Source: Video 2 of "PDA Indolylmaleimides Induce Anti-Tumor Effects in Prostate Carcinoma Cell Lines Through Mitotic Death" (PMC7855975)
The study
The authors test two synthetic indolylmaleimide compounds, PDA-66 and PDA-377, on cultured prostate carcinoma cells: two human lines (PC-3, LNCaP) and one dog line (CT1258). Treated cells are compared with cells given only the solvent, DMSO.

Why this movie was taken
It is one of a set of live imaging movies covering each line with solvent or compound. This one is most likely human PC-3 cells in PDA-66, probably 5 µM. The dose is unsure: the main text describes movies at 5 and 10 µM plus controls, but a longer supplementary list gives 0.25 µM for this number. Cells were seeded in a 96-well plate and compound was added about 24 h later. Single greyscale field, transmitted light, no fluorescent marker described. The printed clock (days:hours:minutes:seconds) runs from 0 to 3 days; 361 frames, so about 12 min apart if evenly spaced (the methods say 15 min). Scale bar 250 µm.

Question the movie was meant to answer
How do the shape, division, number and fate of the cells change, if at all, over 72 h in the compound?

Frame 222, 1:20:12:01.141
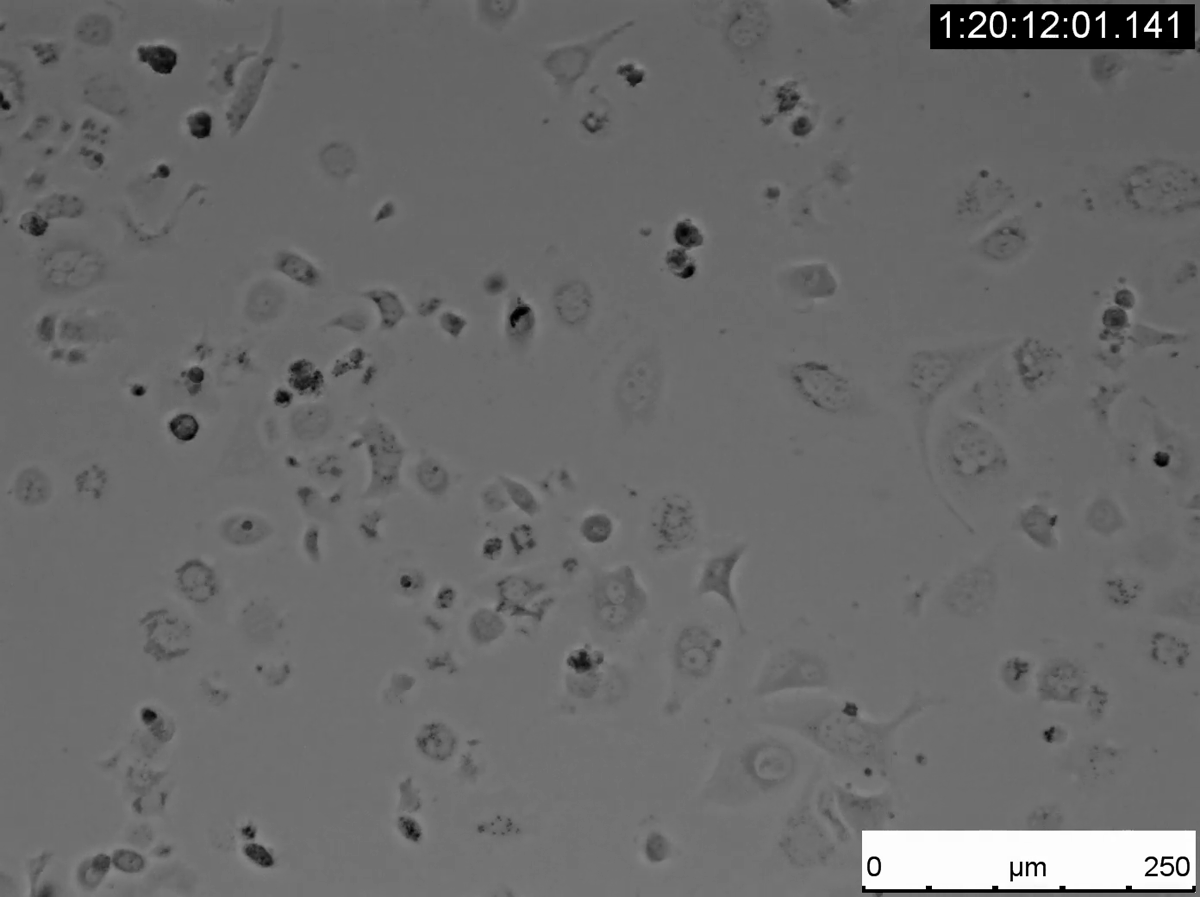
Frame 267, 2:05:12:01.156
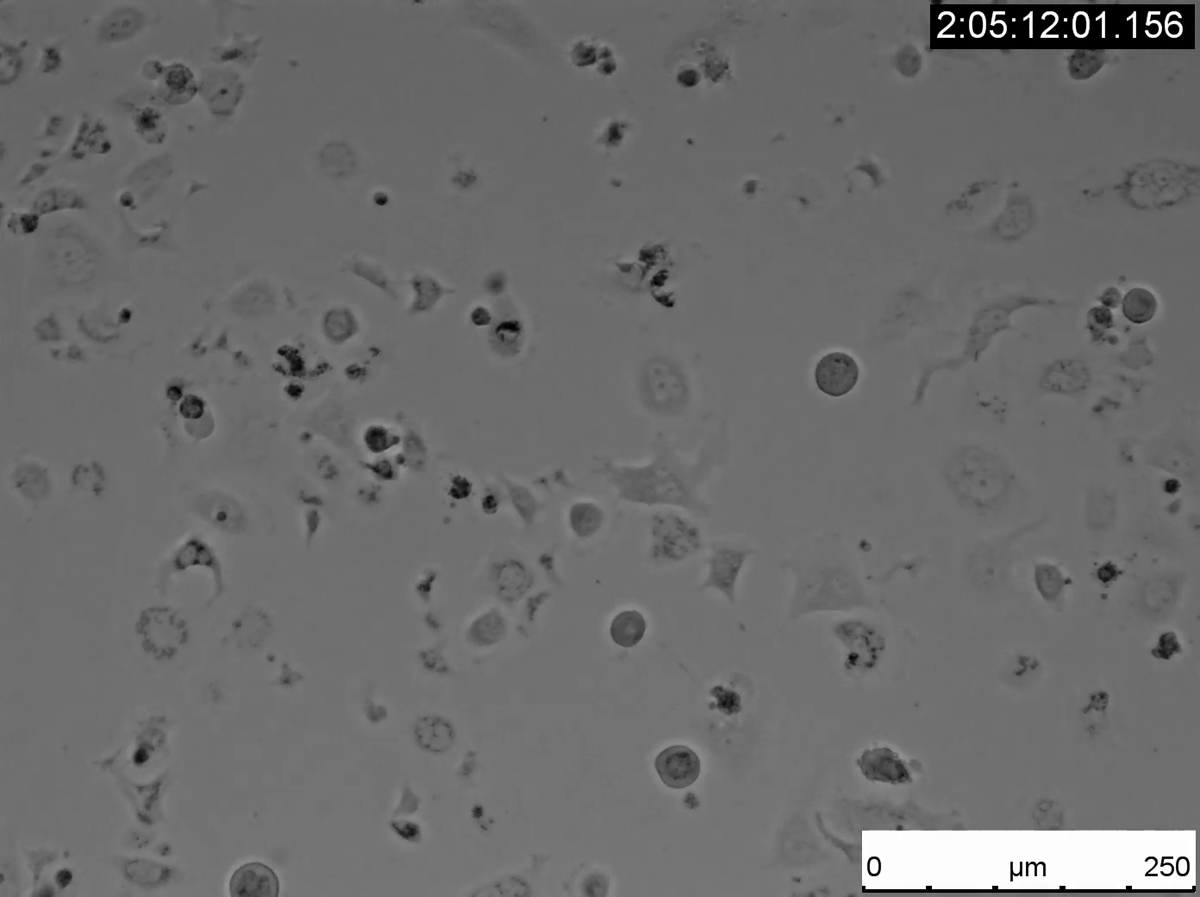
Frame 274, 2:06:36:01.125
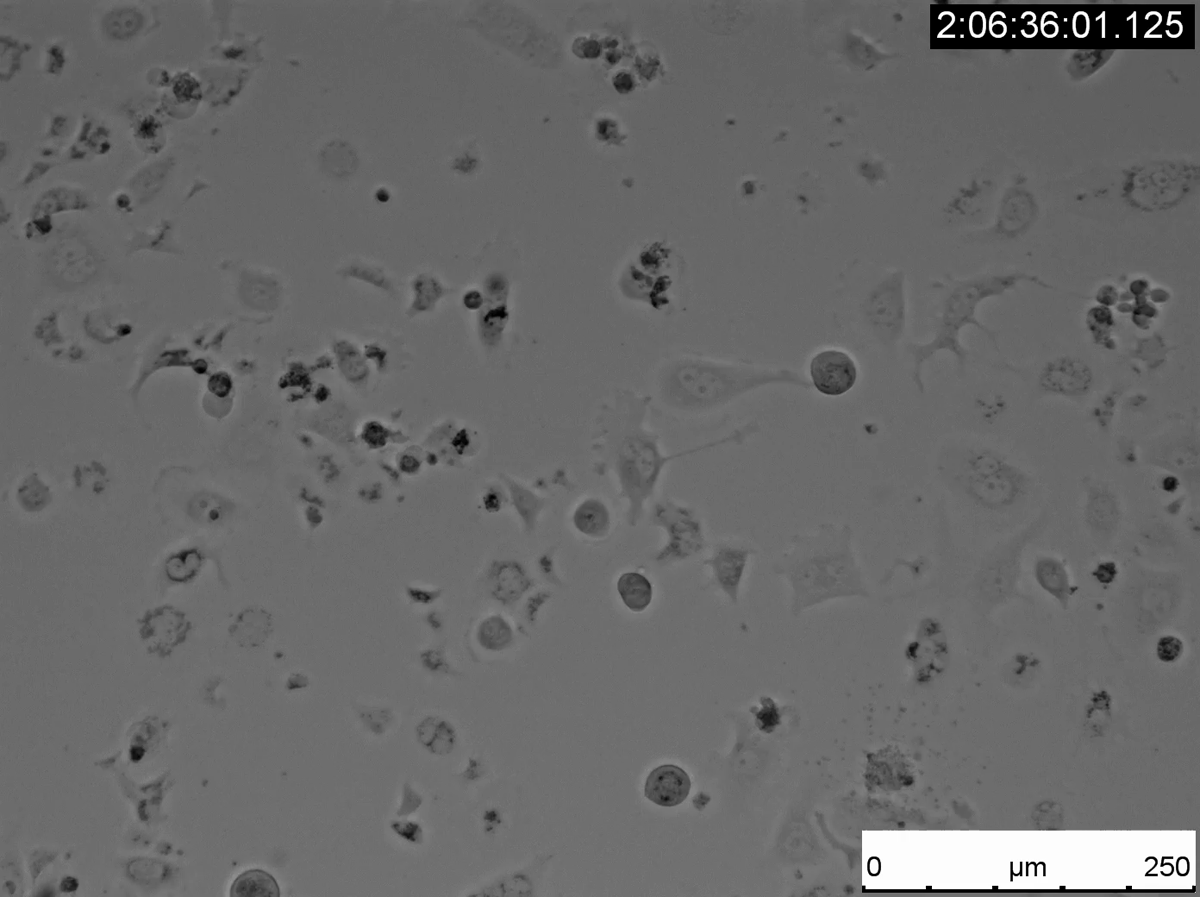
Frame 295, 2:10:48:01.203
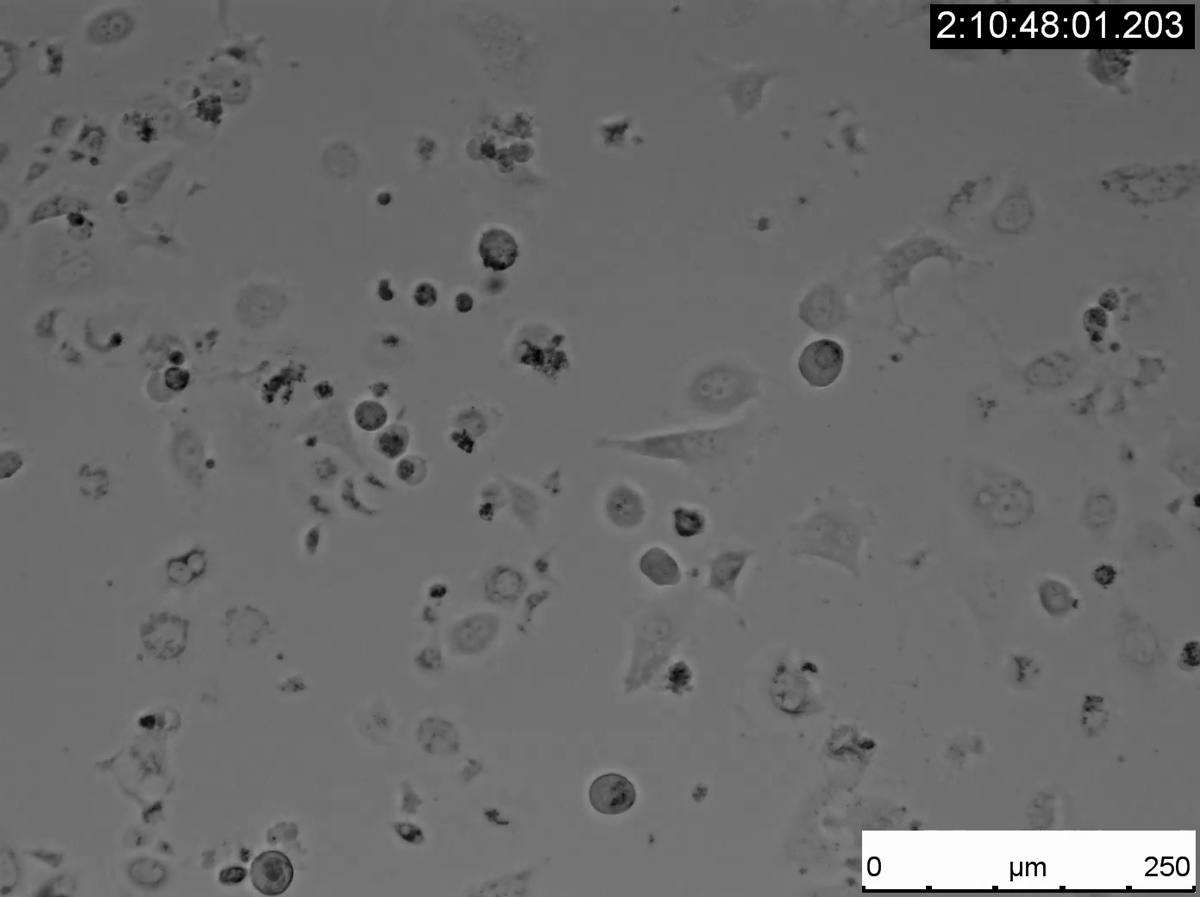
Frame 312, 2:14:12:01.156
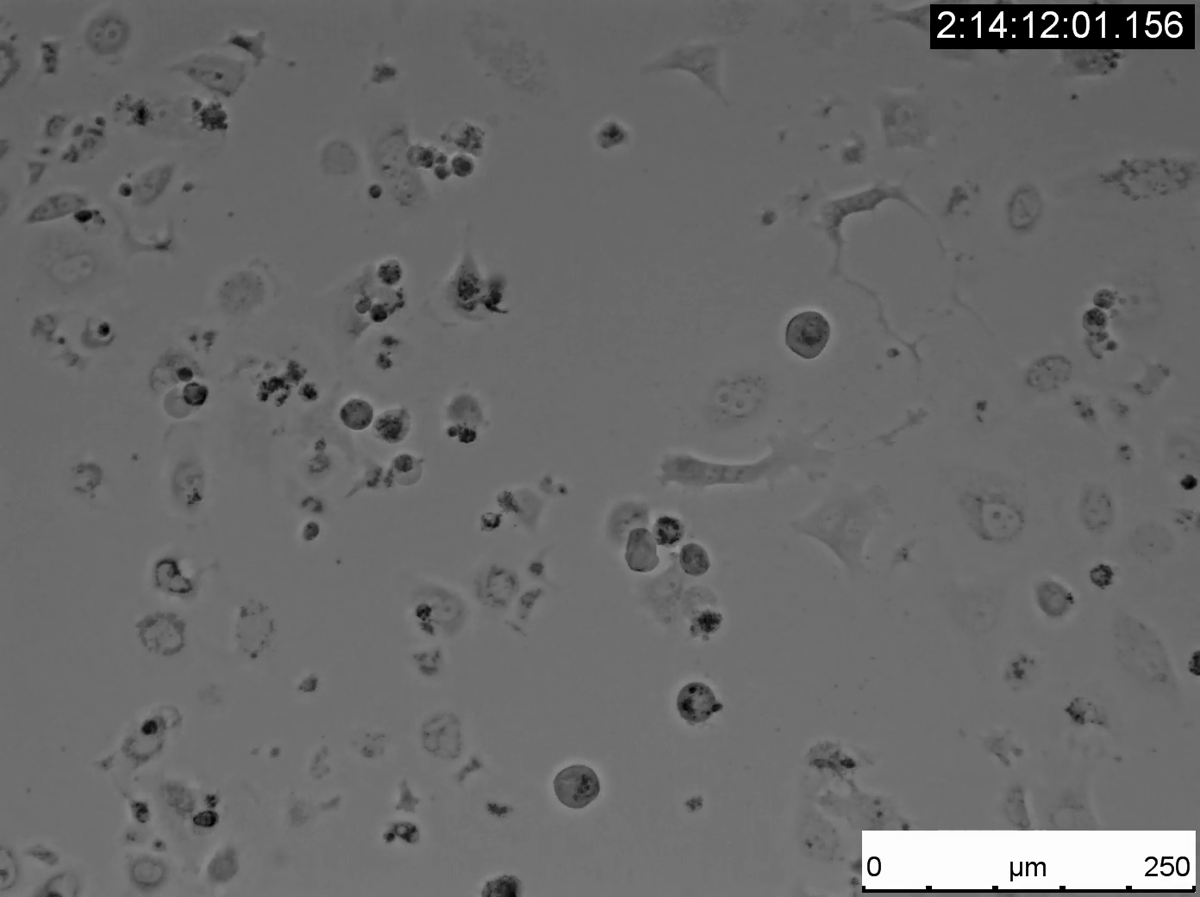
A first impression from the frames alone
A sessile stippled survivor contracts, recovers, then collapses, each time beside a crawling neighbour. Seen: a flat cell with many separate dark granules holds the same spot from about frame 100. At frame 258 it is squeezed into a compact crescent with the spindle-like crawler against it. By 267 it is spread again as the crawler has moved above it. It arches again at 278 with the crawler still close, and is a dense body by 289-295. The notes record only the last collapse. Inference: a weakly adherent, damaged cell may be mechanically displaced or triggered by its motile neighbour, with a reversible contraction some hours before death. Intrinsic pre-apoptotic contraction is the alternative.

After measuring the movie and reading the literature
Speckled cell dents, recovers, later collapses
One speckled, stationary drug-treated cancer cell was dented twice as a crawling neighbour reached it and recovered each time, then arched again and collapsed when that neighbour was about 33-40 micrometres away; what caused each step is untested.

What caused these shape changes could not be tested: the movie has no marker for adhesion, membrane, nucleus or death, and too few cells to relate contact to death. What follows is mainly a description of one cell.

The stippled cell is one piece of a long-arrested round cell that split unequally into about three pieces at frames 84-96. It then stays flat for about 38 hours. A crawling neighbour dents it at 231-236 and again at 253-258. In the second event it loses 41% of its area and darkens, then re-spreads fully by 269-271 as the crawler moves past. The two cells were at the limit of measurable contact about an hour before the area fell. Drift was small and no frame was repeated.

A second arch grows from 268 to 278. The crawler is still within 4-10 micrometres, as the reader said, but no cell body is visible in the notch and a rounded cell touches the lower end. My test of notch direction did not separate this arch from the earlier dents, and it failed to show the crawler in dents where it is plainly at the edge, so it decides nothing. The cell partly recovers, then collapses between 287 and 288. The crawler is then 33-40 micrometres away, but the rounded cell abuts it. The reader's 'each time' therefore holds for three of four shape changes and not for the collapse.

Other cells do not settle the cause. By eye, 2 of 4 clearly indented stippled cells collapsed abruptly, one condensed slowly over about 20 hours of contact and beyond, and one could not be followed. Of 5 without an indenting neighbour, one collapsed abruptly with no crescent, one condensed slowly and three stayed flat. The difference leans towards contact but rests on nine unblinded cells. Contact is at least not required, from one case.

In Video_3 one measured stippled cell opened a deep arc, solidity 0.81 to 0.42, recovered within one to two hours and had not collapsed about five hours later. Arching thus need not mean death within hours, in that cell. A pale neighbour lay close to it, so it does not prove that arching is self-driven.

The reading I favour, at 0.55, is a damaged daughter whose edge retracts and re-spreads, sometimes set off by a neighbour, and which dies mainly on its own schedule. Apoptosis, weak adhesion and contractility are inferred. The paper describes death and slippage, and its Figure 2 seems to use this movie, but the passages read do not mention such contacts. Searches gave no closer match in titles and openings. Interest is low.

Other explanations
1. Contact triggers or advances death. For: A and B crescent beside a neighbour, then collapse; 2 of 4 versus 1 of 5 above. Against: C collapses without visible contact; A recovers fully and its crawler has left; Q lies by a neighbour about 20 h and only condenses slowly. 0.15.
2. Wholly intrinsic contraction, contact coincidental. For: arch 2 and the Video_3 arc show no body in the notch; the angle test does not tie any dent tightly to the crawler. Against: dents 0 and 1 coincide with the crawler's arrival by eye. 0.15 for contraction 1, about 0.5 for arch 2.
3. Pull or push by the rounded cell or a thin crawler process in arch 2 or at collapse. For: contact at 275-277 and 286-287. Not excluded, 0.3.
4. A thin unseen lamella of a neighbour fills the 'empty' notches. Not excluded, 0.2.
5. Drift, repeated frames: excluded. Rivals 2-4 overlap.

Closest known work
Nearest paper opened: PMC7855975 (passages). Same cells, drug and movie; reports mitotic death, slippage and merging daughters. Left as new: only the description of reversible denting and arching in this cell before collapse. Not opened, seen as search title and opening only: PMC5711930 and PMC6274067 (cell fates after mitotic slippage), PMC12503947 (computational model of contact- and mechanically triggered death), PMC7500557 (mechanics of enucleated cells; relevant only if the stippled cell lacks a nucleus, unproven). Their full texts may cover this.

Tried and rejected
First track jumped from A to the crawler; rebuilt with exclusion. Notch-angle and notch-filling test failed its own visible cases and is not used as evidence. A check over-trims A at 277 (1,564 px2). C's solidity dip at 253 (0.69) is taken as a mask fluctuation. F dents and recovers with no body in the notch, but a neighbour's process reaches towards it; left out of counts. P (crescent beside its sibling since division), J, K, L, M, N and S were not clean enough to score. The second Video_3 cell moves and changes shape beside a star-shaped cell; a clear re-spread is not shown. A first draft gave Q over 30 h of contact, a 14 px shift of A, and used the notch test as evidence; corrected here.

